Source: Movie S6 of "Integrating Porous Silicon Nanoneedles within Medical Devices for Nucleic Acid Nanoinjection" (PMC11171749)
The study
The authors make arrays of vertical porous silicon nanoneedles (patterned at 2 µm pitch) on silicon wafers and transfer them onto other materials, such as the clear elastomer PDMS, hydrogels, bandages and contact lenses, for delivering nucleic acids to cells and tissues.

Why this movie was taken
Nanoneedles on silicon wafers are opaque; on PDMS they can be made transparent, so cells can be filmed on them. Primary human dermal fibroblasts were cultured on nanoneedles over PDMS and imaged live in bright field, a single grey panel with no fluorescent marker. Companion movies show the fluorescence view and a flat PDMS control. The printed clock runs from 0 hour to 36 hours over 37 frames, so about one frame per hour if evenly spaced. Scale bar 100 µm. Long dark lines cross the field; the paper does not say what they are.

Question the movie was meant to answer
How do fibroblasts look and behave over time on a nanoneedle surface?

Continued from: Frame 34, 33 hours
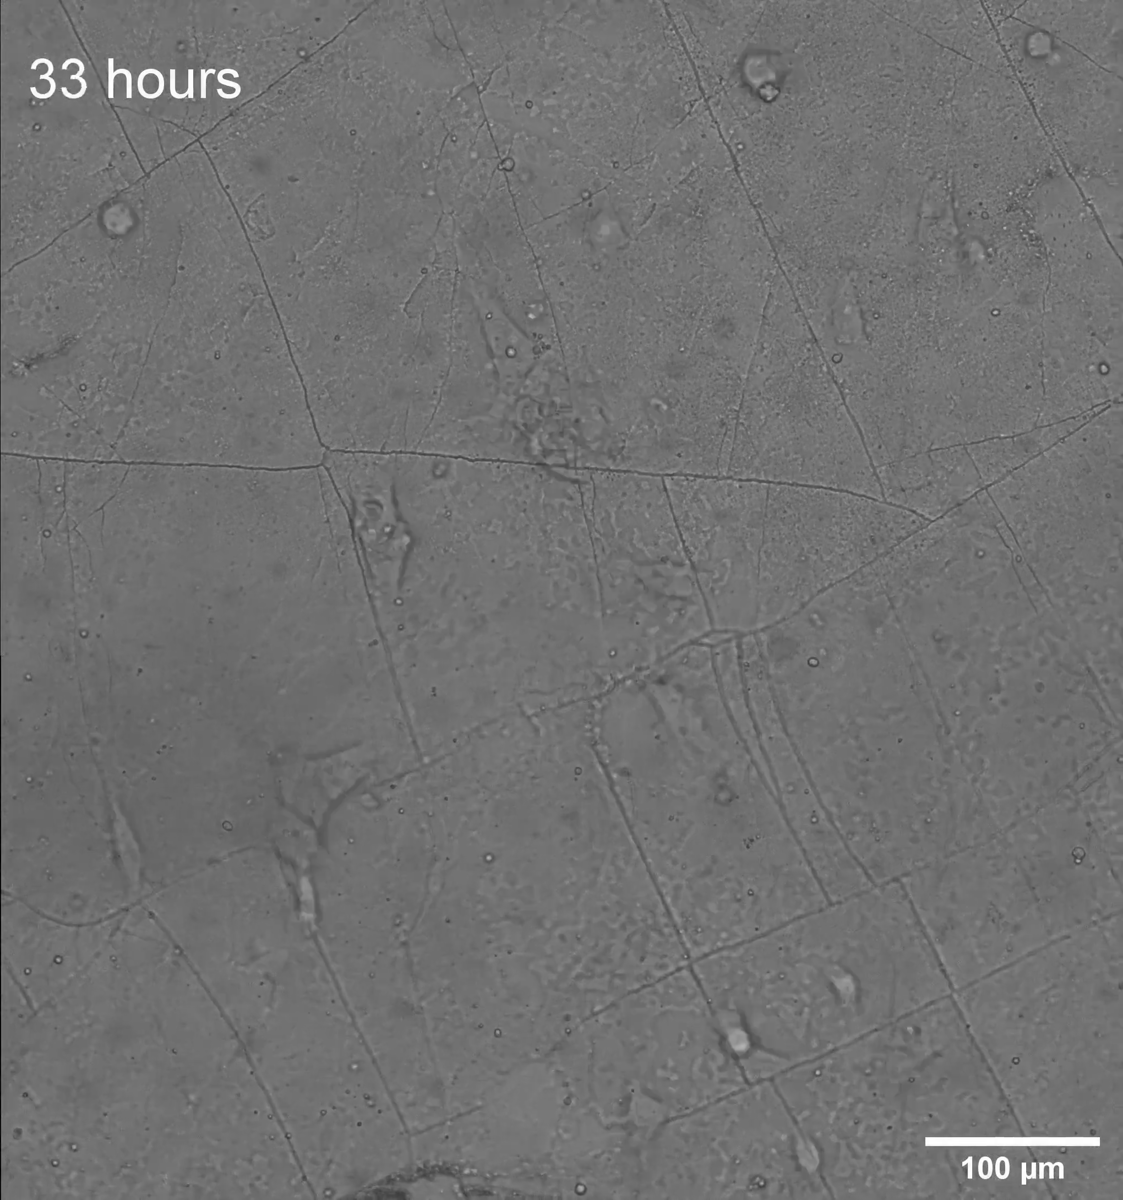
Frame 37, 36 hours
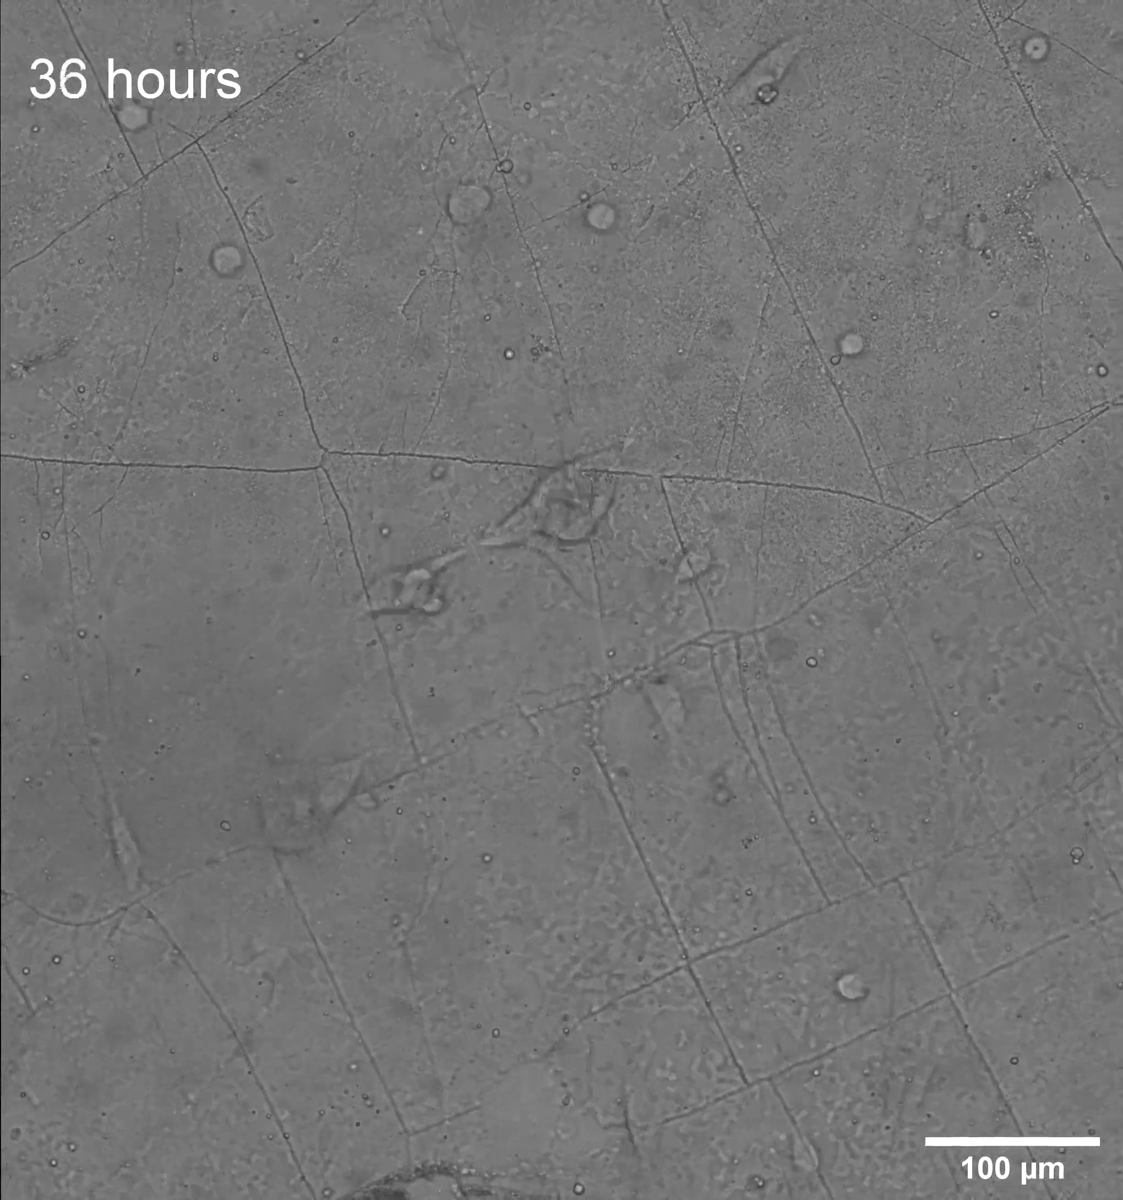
The cluster reaches its widest spread, then lets go. In the companion fluorescence its cells stay flat through 35 hours, covering about 7,800 µm²; by 36 hours that has halved as they draw into one angular body, some 40 µm lower and below the line. Probably the thin sheets' adhesions failed close together while cell–cell contacts held. The steep-line body moves about 45 µm down and right, and a taut strand now joins the two, so myosin tension is probably acting through cell contact as well as substrate anchors. The former partner and the former parallel-line cell also shorten in this hour.

The almost unlabelled tail cell is a separate flat spindle by 34 hours; it moves about 65 µm up and away and rounds into a 25 µm sphere by 36. Its departure confirms that cells of this group can part. The upper-right spindle rounds by 34 hours and stays round, while a top sphere respreads and holds. An upper-left sphere drifts, probably unanchored.

Many cells do hold: the lower-right cell has stayed flat for about eight hours, the far-left spindle for about twelve. No division is clear. In the companion flat-PDMS film most cells are flat by about 12 hours and a similar clump has dispersed, so spreading here is slower and less stable. One field of each cannot separate needles from seeding or the lined surface.

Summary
Fibroblasts move by pushing out actin-driven protrusions, anchoring them through integrins and pulling with myosin. Here that machinery works, but for about a day most grips are brief. At 0 hours, rounded and already spread cells coexist; by 1–4 hours, cells spread, polarise and crawl with rear release. Single cells then alternate between taut spindles and spheres, often within an hour. Several round up together at 15–16 hours, and many respread by 18–20 hours, so rounding is usually reversible.

From about 27–28 hours, spreading lasts longer. In the companion fluorescence film of this same field, rounded outlines fall from roughly 60% of labelled single objects at 13–20 hours to about a third at 28–35 hours, and several cells stay flat for eight hours or more. The large central body is a cluster: it appears to take in a neighbour by 6 hours, stays heaped through about 27 hours apart from brief spreads, and roughly doubles its labelled area between 28 and 35 hours. By 36 hours it has recoiled, with a taut strand joining it to the body below. Probably contraction and cell–cell cohesion compete with a substrate grip that is weak at first and improves.

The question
The movie answers it partly. On this surface the fibroblasts attach, spread, polarise and migrate, and many remain active for 36 hours. The 6-hour frame shows front-to-rear polarity beside a heaped cluster and spheres; 19 and 24 hours show grip gained and lost; 36 hours shows mixed shapes and the connecting strand. Late thin sheets are almost invisible in bright field, so this view alone underestimates spreading. In the companion flat-PDMS film, labelled area doubles within about 10 hours and few cells are round by 13–20 hours, so spreading on the needle surface looks slower and less stable. With one field of each, needles, seeding, the lined surface and chance cannot be separated. Adhesions and needles are not resolved, and the persistent spheres cannot be judged without a viability marker.

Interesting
1. Stable spreading begins late, after about 27 hours. Porous silicon nanoneedles of this kind were already degraded by 24 hours in cell culture in earlier work (PMC6606440), so the cells may grip better once the tips are gone; matrix they lay down themselves could do the same. Confidence is low, since this movie shows no needles. Test: film cells on non-degrading needles of the same shape, and on pre-dissolved arrays with or without fresh fibronectin.

2. The cluster gathers, sheds and tethers cells, suggesting that cohesion rivals substrate grip. I am confident it is multicellular, because differently labelled bodies are resolved within it; on flat PDMS a similar clump dispersed by about 12 hours. Test: label nuclei and membranes, then block N-cadherin or increase fibronectin coating; if cohesion competes with adhesion, either should disperse it sooner.

3. No division is clear in this field. Quiescent fibroblasts need spreading and tension to re-enter the cycle, although cells already cycling can manage without (PMC3535415), and fibroblasts proliferate more slowly on some nanowire arrays (PMC4282547). Poor grip is therefore only one possibility. The authors report dividing cells on these needles, and here the cells are few, clusters hide nuclei and hourly frames can miss mitosis. Test: EdU or FUCCI on needles and flat PDMS, imaged every 5–10 minutes.

